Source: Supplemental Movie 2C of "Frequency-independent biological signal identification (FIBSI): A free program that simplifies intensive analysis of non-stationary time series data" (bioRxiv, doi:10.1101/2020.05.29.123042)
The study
The authors present a free program that picks out events in noisy time series. They test it on voltage recordings from rodent sensory neurons and on fluorescence movies of gut motility in living zebrafish larvae, unfed or fed paramecia.

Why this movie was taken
It is one of the example movies of an unfed larva, about 7 days old, anaesthetised in tricaine and embedded in agarose. The larva had been bathed for 2-4 h in Nile Red, a dye used as contrast agent to outline the inside of the intestine (red); it does not report calcium or nerve activity. The dim grey appears to be bright field. The caption does not say whether this larva is wild-type AB or Tg(-8.3phox2bb:Kaede). Single panel, confocal, 10X objective, about 22 °C. The caption gives 0.659 s per frame; about half the frames in this file are repeats, so elapsed time is uncertain. Acquired at 1.406 µm per pixel; no scale bar or clock.

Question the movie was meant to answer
Does Nile Red bathing make gut movements visible, and where, in which direction and how often do they occur along the intestine?

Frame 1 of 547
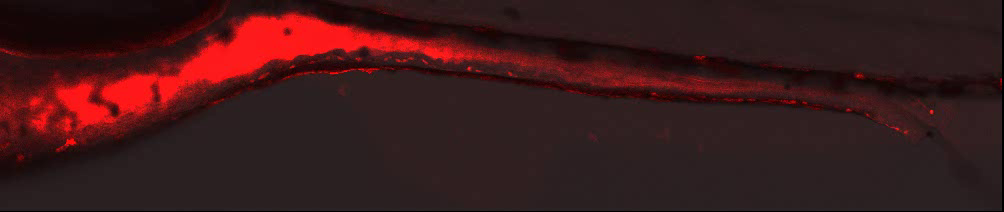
The gut of this unfed, week-old larva is a single tube running from the intestinal bulb, below the swim bladder, through the mid-intestine to the vent at the tail-ward end. An epithelium lines the lumen, wrapped by circular and longitudinal smooth muscle with enteric neurons among them. In other work on fasted larvae of this age, waves in the bulb run mainly toward the mouth, those in the mid-intestine toward the vent, and the rectal end shows both (PMC11611181). Regular vent-ward constrictions at about 1-2 per minute occur even without food and may reflect slow waves from pacemaker-like interstitial cells (PMC8821699). Tricaine suppresses body movement by blocking voltage-gated sodium channels, and may also dampen neural control of the gut.

The larva has probably swallowed the Nile Red, which now marks luminal space rather than muscle or nerve activity. The dye is densest from the rear of the bulb into the wider proximal intestine, so the most concentrated content is held proximally. It continues, much more dilute, through a lumen still about 20 µm deep in the distal intestine, and only the last stretch before the vent looks empty. In the bulb, dark indentations break up the dye, probably epithelial folds, with mucus or debris as alternatives. A single frame cannot separate active contraction from resting shape; shifts of the dye's edges over time will reveal wall movements and their direction.

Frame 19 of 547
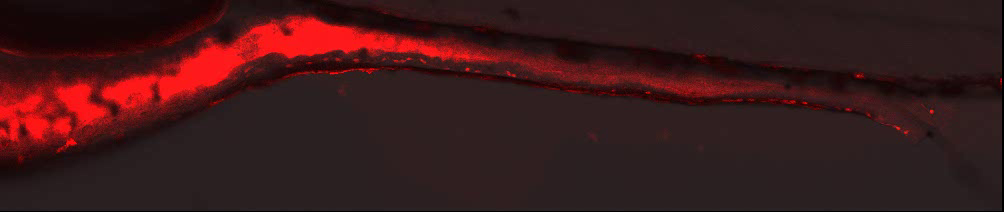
The bulb is in mid-cycle: its front relaxes and refills while a shallow squeeze passes through the middle toward the mouth. Nile Red-marked fluid fills the previously dim front within about the first third of the interval, before the column farther back reaches its narrowest. The front is therefore probably reopening after an earlier contraction, rather than being filled only by this squeeze. The narrowing then moves about 130 µm mouth-ward, from the rear of the bulb to just behind the largest fold, and the column widens again in its wake, as expected of circular muscle contracting in sequence. By the end, the column near the bend into the intestine has thinned and turned patchy, so a second squeeze may be starting there. One short episode gives no rhythm, and fluid moving through the optical section could contribute.

The dark indentations hold their places while dye fills the spaces between them, which favours epithelial folds over drifting debris. The stationary bright patch on the ventral side argues against whole-body movement.

In the distal intestine, the ventral wall bows outward over a pocket of dilute dye, and this bulge moves some 40 µm toward the vent, so its muscle is probably moving fluid in the opposite direction to the bulb's.

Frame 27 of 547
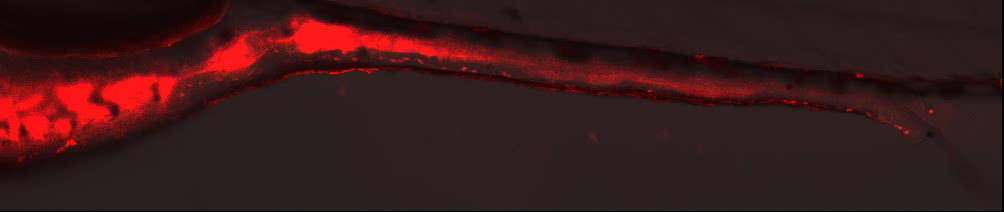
The second squeeze suspected at the bend is now clear, and it spreads both ways from its starting place. Toward the mouth, a ring of circular muscle closes the rear of the bulb: the ventral wall lifts into the lumen, thins the broad Nile Red column to a narrow neck and carries it forward, while a pocket of dye swells behind it. This order fits a travelling contraction with relaxation and refilling in its wake. A static fold would not advance this way, and a shift in focus explains it less well, because the wall itself changes shape.

Toward the vent, the hazy, dye-poor stretch that first appeared just ahead of the bend extends back into the bend. Only weak dye then links the rear-bulb pocket to the dense content of the proximal intestine. The bend is thus probably contracting too, as the start of an opposite-running limb of the same squeeze, and the partial closure probably limits flow between the two compartments.

In the distal intestine, the dye-filled ventral bulge keeps moving toward the vent by a few tens of micrometres. That supports a separate vent-ward wave already under way there; repeated passes would be needed to establish its rhythm.

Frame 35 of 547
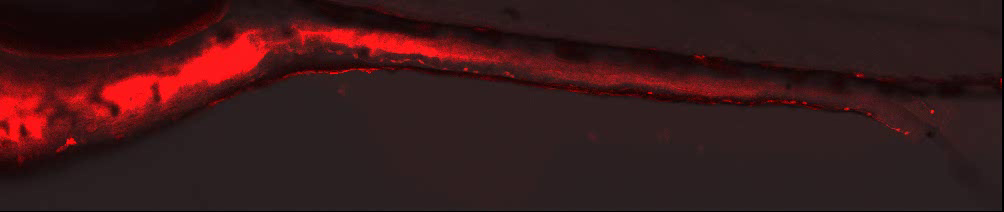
The rear of the bulb is relaxing and refilling as the squeeze passes toward the mouth. The narrow neck reopens progressively: the Nile Red pocket behind it lengthens forward, its ventral edge drops as the wall gives way, and it joins the bulb's main contents, while its rear edge stays near the bend. Late in the interval, the mid-bulb loses dye and a gap separates the front contents from the refilled rear. That is probably the contraction arriving there, although fluid leaving the optical section could add to it.

The opposite limb of the squeeze now occupies the bend and the first stretch of intestine, which narrows from a plump, dye-filled segment to a thin, patchy column, its narrowest point moving a short way toward the vent. Muscle contracting there is probably sending some fluid forward into the relaxing bulb and some vent-ward. The opposing waves therefore appear to share a starting place at the junction of bulb and intestine. The distal bulge has gone on toward the vent too, but it set out well before this squeeze and so belongs to an earlier wave.

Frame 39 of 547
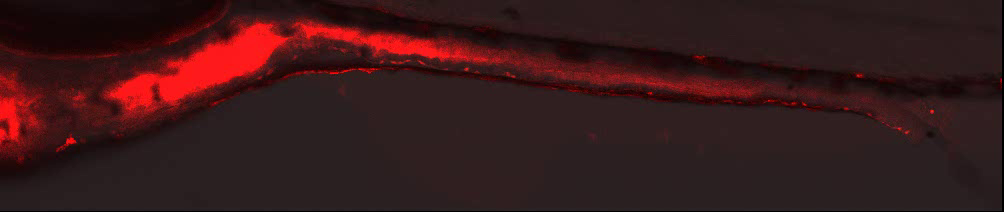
The mid-bulb is emptying further, consistent with the contraction that squeezed the rear of the bulb now travelling toward the mouth. The rear edge of the front Nile Red pool retreats mouth-ward step by step, and the dim gap behind it widens. Circular muscle is probably closing the lumen here, but the outer wall shows no clear indentation, so fluid leaving the optical section could explain part of the loss. The dark indentations keep their places as dye withdraws around them, again favouring epithelial folds.

Behind the gap, the relaxed rear of the bulb holds a fuller, more solid pocket. Its front tip draws back slightly while its rear extends to the bend and meets the intestinal dye column. Some fluid is therefore probably slipping back from the contracting mid-bulb, so the wave mixes as well as propels. The mouth-ward side of the bend is thus reopening, while the ventral wall stays lifted just behind it. That fits the vent-ward limb of the squeeze moving on into the proximal intestine, although so short an interval shows little of its travel.

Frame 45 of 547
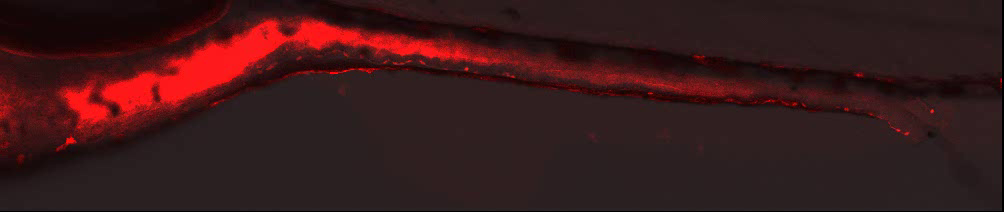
The contraction has probably reached the front of the bulb, while the mid-bulb behind it relaxes and refills. The front Nile Red pool shrinks and fades first, until it has almost left the view. Dye then returns to the mid-bulb: a faint patch just ahead of the rear pocket brightens and spreads, fastest late in the interval, and joins that pocket around the epithelial folds. The dye-poor gap has thus moved mouth-ward, as expected of a travelling squeeze with relaxation in its wake, although the outer wall shows little indentation.

The rear pocket stays full as dye spreads forward, so it is unlikely to be the only source. Some fluid has probably slipped back past an incompletely closed ring, partly outside the optical section; this strengthens the case for mixing. The rest may have gone toward the mouth, beyond view.

At the bend, dye now bridges bulb and intestine more broadly as the muscle there relaxes, while the next stretch of intestine is narrower and dye is denser just beyond it. This is the sequence expected of a squeeze moving toward the vent. Near the vent, the ventral wall bows outward by a few micrometres, probably as displaced fluid arrives.

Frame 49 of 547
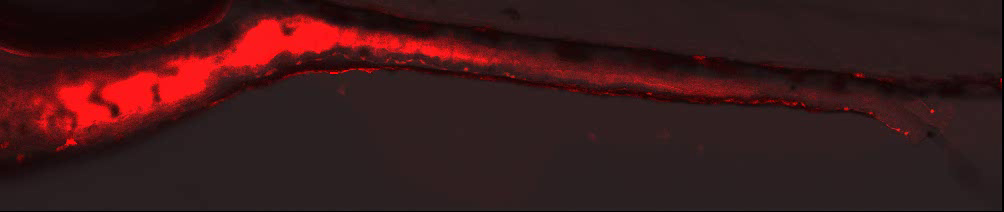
A new ring of circular muscle is closing the rear of the bulb and starting to travel toward the mouth, the second clearly seen neck to form here. The ventral wall swells into the lumen and the dorsal edge of the Nile Red column moves in to meet it, so the column thins slowly at first and then pinches clearly late in the interval. The narrowest point shifts mouth-ward as it deepens. The body's ventral outline stays put, which argues for local wall movement rather than whole-body drift.

Behind the ring, the bend fills out and its dye becomes more solid, probably because its wall is relaxing and some squeezed fluid slips back. Ahead of it, dye spreads faintly into the front of the bulb late on, consistent with forward displacement.

This return at nearly the same place supports repeated initiation near the bend, but two passes cannot establish a regular rhythm. No new intestinal squeeze starts with it: the proximal intestine behind the bend is still narrow from the previous one.

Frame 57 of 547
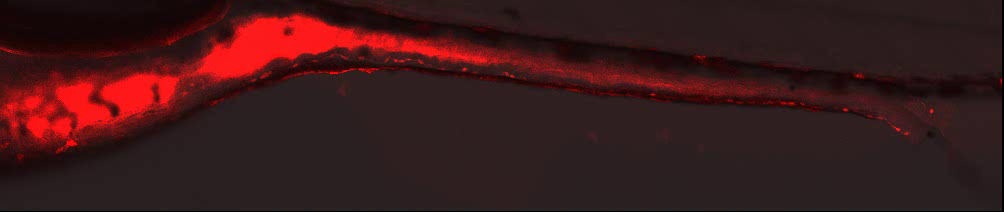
The second ring of circular muscle has nearly closed the lumen and is carrying its squeeze mouth-ward from the rear of the bulb. The ventral wall's swelling advances with the constriction, and the Nile Red column thins to a thread early on, then breaks into a faint haze that has moved about 80 µm forward by the end. Ahead of it, the front pool's rear edge retreats while dye reaches farther into the front of the bulb, so at least some fluid is being pushed toward the mouth.

Behind the ring, the pocket's front tip advances as the wall relaxes. The residual haze may mark a small leak-back path, but this closure looks tighter than the mid-bulb one before it. It repeats the earlier sequence of squeeze, forward shift and refilling, strengthening the case for repeated waves from near the bend.

Behind the bend, the intestinal column stays thin along its ventral side, now about 100 µm from where the first squeeze crossed the bend, and dye begins to brighten farther along. That is probably the first squeeze's vent-ward limb still on its way, slower than its partner in the bulb.

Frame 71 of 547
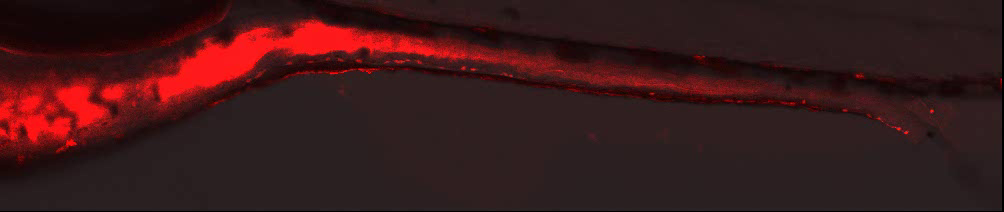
The second squeeze has moved from the rear of the bulb into the mid-bulb, while the wall behind it relaxes. The nearly closed neck reopens first: the rear pocket's front tip advances, meets the mid-bulb dye and merges with it through a widening channel. Only then does the mid-bulb thin, starting with small patchy losses on its ventral side and emptying fastest late in the interval, until haze separates the shrunken front pool from the rear column. The fixed dark folds serve as landmarks for this mouth-ward shift. Dye also becomes denser around the folds at the front, so the contraction is probably driving fluid forward, although some may be leaving the optical section.

At the bend, the plump segment narrows late on as its dorsal edge dips, so circular muscle is probably contracting there again, perhaps starting a third bulb squeeze.

In the proximal intestine, a brightening of the dye moves roughly 100 µm toward the vent over the interval. With the narrowing that preceded it behind the bend, this is good evidence that the first squeeze's vent-ward limb has carried fluid along the intestine.

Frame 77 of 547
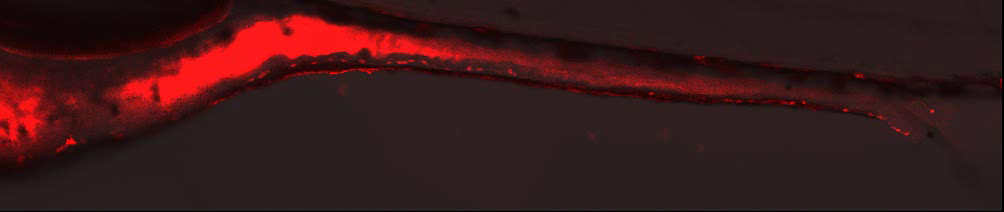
The second squeeze is now clearing the mid-bulb and pressing on toward the front. The front Nile Red pool withdraws mouth-ward, slowly at first and then sharply late in the interval, leaving only haze between the fixed epithelial folds. Just behind the largest fold the order is offset: dye there fades first, then returns as the rear pocket's tip advances, while the pool ahead is still emptying. This repeats the contraction-then-relaxation sequence of the first wave. The front pool also fades without clear gain farther forward, so some fluid has probably left the view or the optical section.

At the bend, the dorsal dip and the patchy dye beneath it shift mouth-ward, out of the bend and toward the rear of the bulb, before the bend smooths into a broad, solid column. The contraction there has therefore probably moved on rather than simply subsided, which favours a third bulb squeeze in its earliest stage. Just behind the bend, the proximal intestine thins and becomes faintly striped, probably as its muscle narrows the lumen and gathers the wall into folds; so short a shift does not show a second intestinal wave.

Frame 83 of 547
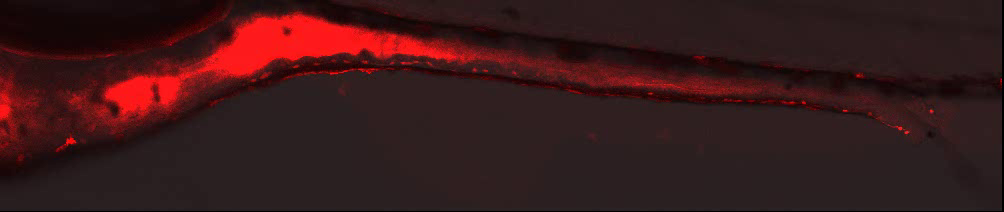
A third ring of circular muscle is tightening at the rear of the bulb while the second wave finishes at the front. Just ahead of the bend, both edges of the Nile Red column move inward, gradually at first and then enough to leave a thin, hazy neck. The bend behind it stays full, as expected if the shallow contraction seen crossing the bend has moved forward and deepened here. A third pinch at nearly the same site strengthens the case for repeated initiation by a local pacemaker region, though its cells are not visible. The three necks have formed about 28 frames apart, nominally 18-19 s, so a rhythm is emerging.

In the front of the bulb, the dye pool fades steadily until only a remnant remains at the edge of view, as the second contraction probably drives fluid mouth-ward or out of the optical section. The mid-bulb pocket brightens and rounds out around the largest fold, consistent with relaxation there and fluid pushed forward from the new ring. Contraction and refilling thus coexist along the bulb. The proximal intestine shows no new vent-ward wave.

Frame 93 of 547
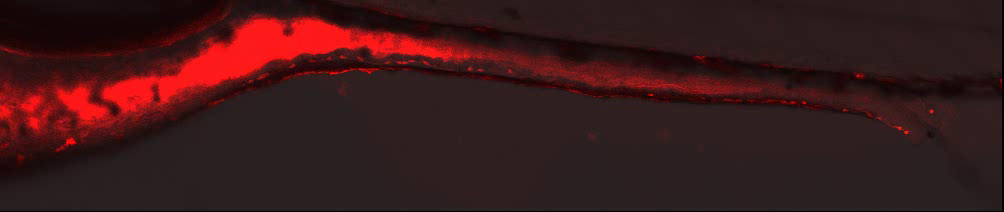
The third squeeze has advanced a short way mouth-ward from the rear of the bulb, while the front relaxes and refills after the second wave. The hazy neck first shifts forward and shortens as the Nile Red column behind it extends. It then reopens midway through the interval and widens until rear and mid-bulb contents form one continuous column.

Ahead of it, dye passes the largest fold early, builds into a solid pool, then appears as separate patches farther forward that brighten late. Fluid is probably being pushed by the squeeze into a relaxing bulb, threading between epithelial folds that stay in place. The remnant at the mouth-ward edge of view shrinks early, so returning fluid there is unlikely to be the main source, though fluid from outside the optical section could contribute.

Just behind the bend, the dye column thins as its ventral edge rises, so circular muscle is probably contracting there and may be feeding the bulb. Whether this launches a fourth squeeze is unclear, and the intestine shows no clear vent-ward wave.

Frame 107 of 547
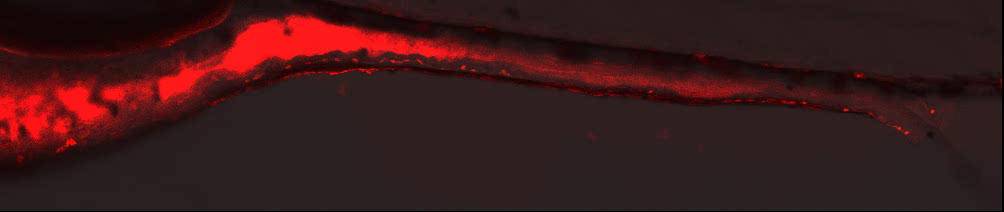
A fourth ring of circular muscle has formed at the bend and moved into the rear of the bulb, which settles the uncertainty about the contraction suspected there. The ventral wall first swells into the lumen at the bend as the dorsal edge dips, and the Nile Red column turns patchy between them. That swelling then eases and the bend refills into a dome, while a second swelling rises just mouth-ward and, late in the interval, pinches the column to a thin neck. Initiation near the bend therefore looks repeated, probably by a local pacemaker region, as for the third ring.

Ahead of it, dye behind the largest fold drops to haze late, at nearly the same time, while the front pool becomes denser toward the mouth. This may be the third squeeze arriving after a long delay, since its neck reopened some ten seconds earlier, or a separate contraction of the mid-bulb. Either way, two constrictions now share the bulb, with a pocket of fluid between them.

Farther back, the distal intestine's dye brightens and its ventral wall bows outward, probably as fluid arrives. The bulge appears nearer the vent than the one present at the start of the interval, which suggests a second vent-ward pass there, though its travel is not traced continuously.

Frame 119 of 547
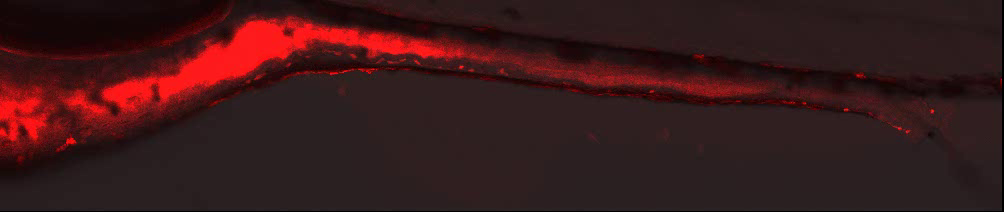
The fourth squeeze moves mouth-ward through the rear of the bulb, and the wall behind it relaxes. The narrow neck shifts forward by several tens of micrometres early in the interval, shrinking the pocket of Nile Red fluid trapped ahead of it. Dye then appears beyond the largest fold, so the mid-bulb is probably relaxing after the third wave and receiving that fluid. By mid-interval the neck reopens, and bend and mid-bulb contents form a broad, continuous column. This fourth ring stayed leakier than the nearly closed second one, so it probably mixes as well as pushes.

Farther forward, the rear of the front pool fades late and leaves a gap, as expected if the third squeeze has arrived there.

Just behind the bend, the proximal intestine thins as its ventral edge rises, probably contracting and feeding the bulb; it may begin a fifth squeeze. The distal intestine's ventral bulge seems to drift vent-ward and flatten, modest further support for an opposite wave, though not proof.

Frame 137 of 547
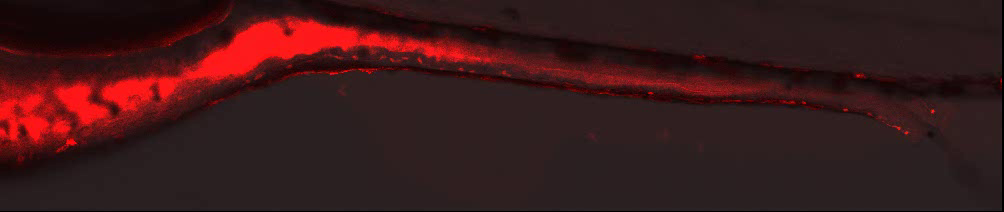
The contraction suspected behind the bend has divided: a fifth squeeze enters the rear of the bulb toward the mouth, while another runs along the intestine toward the vent. At the bend, the ventral wall swells into the lumen, the dorsal edge dips, and the Nile Red column thins and turns patchy by mid-interval. On the mouth-ward side, the loss along the dorsal edge shifts forward as the bend refills into a broad dome, and late on the rear-bulb column narrows from both sides. Circular muscle is thus probably contracting in sequence, with relaxation behind it.

On the vent-ward side, the raised stretch of ventral wall moves about 85 µm along the proximal intestine, at roughly 8 µm/s, and the tip of the dense dye advances some 40 µm ahead of it. This is a vent-ward squeeze that can be followed in the wall as well as in the dye. It is about half as fast as the bulb's waves, so the junction appears to launch both kinds.

Ahead of the fifth squeeze, dye fills in beyond the largest fold and around the folds at the front, probably as the bulb relaxes after the third squeeze and receives fluid from behind. Separate mid-bulb emptying by the fourth squeeze is not evident, so that leaky contraction may have weakened on its way.

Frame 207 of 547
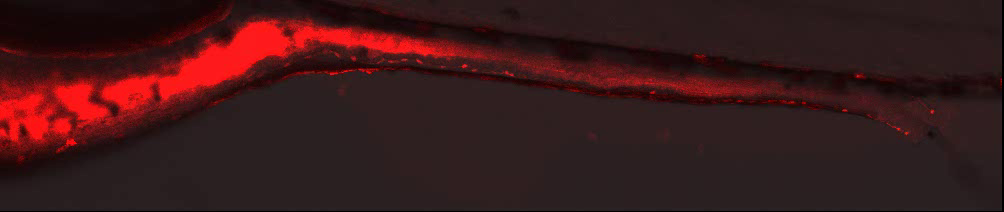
The bulb keeps cycling, but its waves become shallower. The fifth squeeze first travels on, its narrowing moving about 130 µm from the rear bulb to just behind the largest fold and halving the dense Nile Red column there. A sixth then starts at the bend and runs mouth-ward for some 230 µm at about 14 µm/s. It only slightly narrows the rear bulb before thinning the mid-bulb more clearly. A seventh is barely traceable. In the rear bulb these repeats stay about 29 frames apart, nominally 19 s, like the earlier ones. The pacemaker drive therefore seems to continue while the force of contraction, or its recruitment of muscle, falls. With shallow rings, the front stays filled around its fixed folds, so little fluid is displaced.

The vent-ward squeeze launched earlier carries dense dye farther along the intestine before the dye's tip draws back. A slight outward bulge of the ventral wall then progresses down the distal intestine, so the wave's effect probably extends well beyond the segment where the constriction is visible.

Late on, the ventral wall behind the bend rises into the lumen, the dorsal edge dips and the dye between them turns patchy. This probably marks circular muscle closing near the earlier starting site again.

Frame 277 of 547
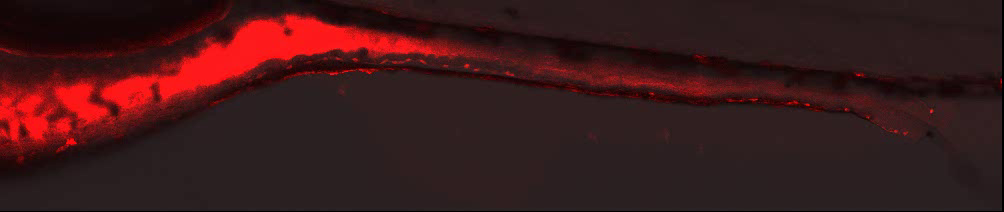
The contraction behind the bend sends a squeeze toward the vent rather than into the bulb. The ventral wall sinks back on the bulb side first while the raised stretch moves on. Over about 20 s nominally, the narrowing advances some 140 µm along the proximal intestine, thinning its Nile Red column, while the bend fills again into a broad, solid column. The tip of the dense dye moves only about 20 µm vent-ward before drawing back, so this wave probably mixes more than it transports.

The rear bulb forms no neck. The mid-bulb column behind the largest fold nevertheless thins briefly twice, modestly and then faintly, and recovers each time. The muscle there probably still contracts periodically, but too weakly to shift fluid visibly at the front. Reduced pacemaker drive, coupling or neural input, the last perhaps damped by tricaine, could explain this; the dye cannot separate them.

Near the vent, an outward bulge of the ventral wall a few micrometres high appears and then steps mouth-ward by roughly 170 µm at about 6 µm/s. This is opposite to the proximal intestine. Other work reports waves in both directions in the rectal end of larvae of this age (PMC11611181), so local hindgut activity is a likely cause.

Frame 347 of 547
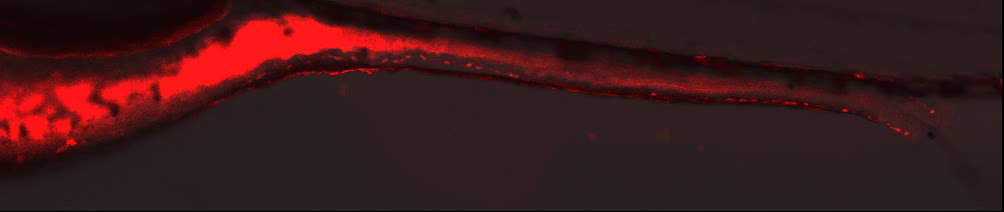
The bend has contracted again and launched another squeeze toward the vent, with no neck in the rear bulb. First the dorsal edge of the Nile Red column dips. Then, near mid-interval, the ventral wall swells into the lumen until a dark cleft almost divides the column. The cleft soon clears from the bulb side, and the raised stretch of wall travels about 170 µm along the proximal intestine at roughly 8 µm/s. The body's ventral outline stays put here, so this is wall movement, probably circular muscle. The tip of the dense dye advances some 65 µm, with fainter dye beyond it, and then partly draws back. Contents are thus pushed vent-ward, although not all of the gain is kept.

Mouth-ward of the bend, the rear bulb keeps its width and the front folds hardly move. The mid-bulb column thins very faintly once and then clearly at the very end, so periodic contraction there continues. Its timing does not follow the strong bend contraction in any obvious way. The bulb's muscle may therefore keep its own rhythm, while the bend's stronger squeezes recur more slowly.

The ventral wall ahead of the vent bows outward by about 5 µm and settles back, again suggesting local hindgut activity.

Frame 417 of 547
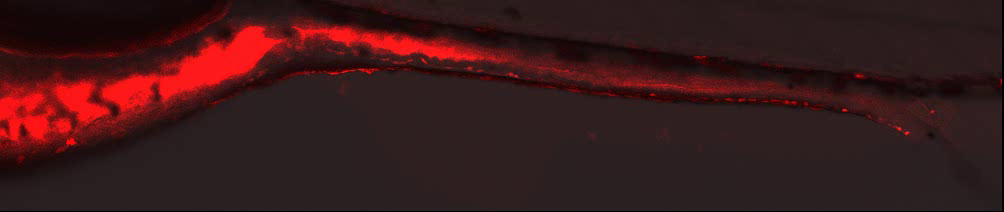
The bend has closed almost completely after a long quiet spell of its own, and the squeeze is spreading vent-ward. For roughly the first two-thirds of the interval, the Nile Red column at the bend stays broad and its wall almost still. Then the ventral wall swells into the lumen and dye clears from the dorsal side, leaving a hazy gap between bulb and intestine, probably by circular muscle contraction. It comes about 100 frames after the previous bend contraction, nominally 67 s, close to the spacing of the ones before, so these strong squeezes look slowly recurrent.

By the end, the swelling has risen higher on its vent-ward side and thinned the adjoining intestinal column, while dense dye reaches farther along the proximal intestine. The bulb-side dye edge creeps slightly back toward the bend, as expected if relaxation is beginning there. As in the previous cycle, the contraction is moving fluid vent-ward; the distal intestine has not yet changed much.

The bulb is not silent meanwhile. Before the bend closes, a shallow narrowing passes from the rear bulb through the mid-bulb and on toward the front, over roughly 200 µm. The front pool keeps its shape around the folds, so this wave is real but probably moves little fluid. The strong bend contraction itself has not yet produced a neck in the rear bulb.

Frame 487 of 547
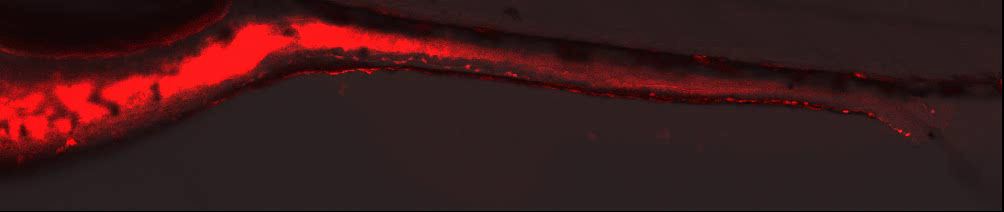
Both limbs of the gut's activity are now visible: the vent-ward squeeze runs on along the intestine, and clear mouth-ward waves return to the bulb. At the bend, the ventral wall sinks on the bulb side first while the part facing the intestine stays raised longer, and the narrowing moves vent-ward at about 9 µm/s. Ahead of it, the tip of the dense Nile Red advances roughly 90 µm, then draws back as the proximal intestine widens. Some fluid has therefore probably returned to the relaxing segment, so the wave mixes as well as transports.

In the bulb, a narrowing passes from the rear through the mid-bulb to the folds near the front, covering about 200 µm at roughly 16 µm/s. A second follows some 38 frames later, nominally 25 s, pinches the rear bulb more clearly and almost empties the mid-bulb on its ventral side before the column recovers. The folds keep their places, so circular muscle contracting in sequence explains this best. The bulb's contractions are strengthening after a weak phase.

Late in the interval, the ventral wall at the bend swells again and the dorsal edge dips, as muscle begins to re-contract at the familiar site.

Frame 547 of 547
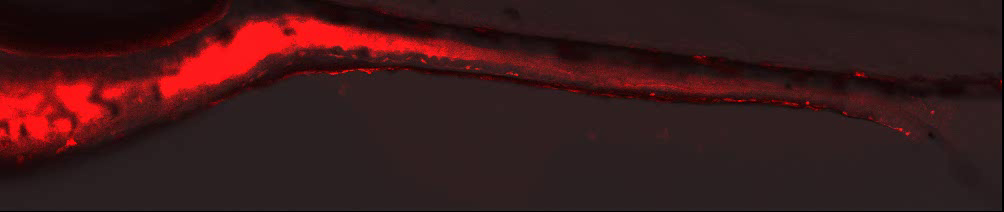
The junction continues to launch squeezes both ways, and the bulb's mouth-ward waves stay strong. Twice, about 38 frames apart (nominally 25 s), the ventral edge of the rear bulb rises and the mid-bulb's Nile Red column then thins to haze behind the largest fold. The first of these recovers fully, and the second empties the mid-bulb at the very end. That rear-to-middle order, with folds in place, fits circular muscle contracting in sequence; fluid leaving the optical section may add to the loss. The front pool ends more solid between its folds, consistent with forward displacement.

The bend contraction that had just begun meanwhile moves vent-ward at about 8 µm/s, thinning successive stretches of the proximal intestine. The tip of the dense dye advances some 30 µm and draws back. The bend then contracts once more near the end, after a shorter gap than before. Close to the vent, the ventral wall bows outward by a few micrometres and stays so.

The weak phase of the bulb was therefore reversible. Fluctuating pacemaker drive, coupling or neural input could explain this; a fixed tricaine block is less likely. Overall, the dye reveals persistent, rhythmic mouth-ward waves of varying depth in the bulb and slower, less frequent vent-ward waves in the intestine, both starting near the bend.

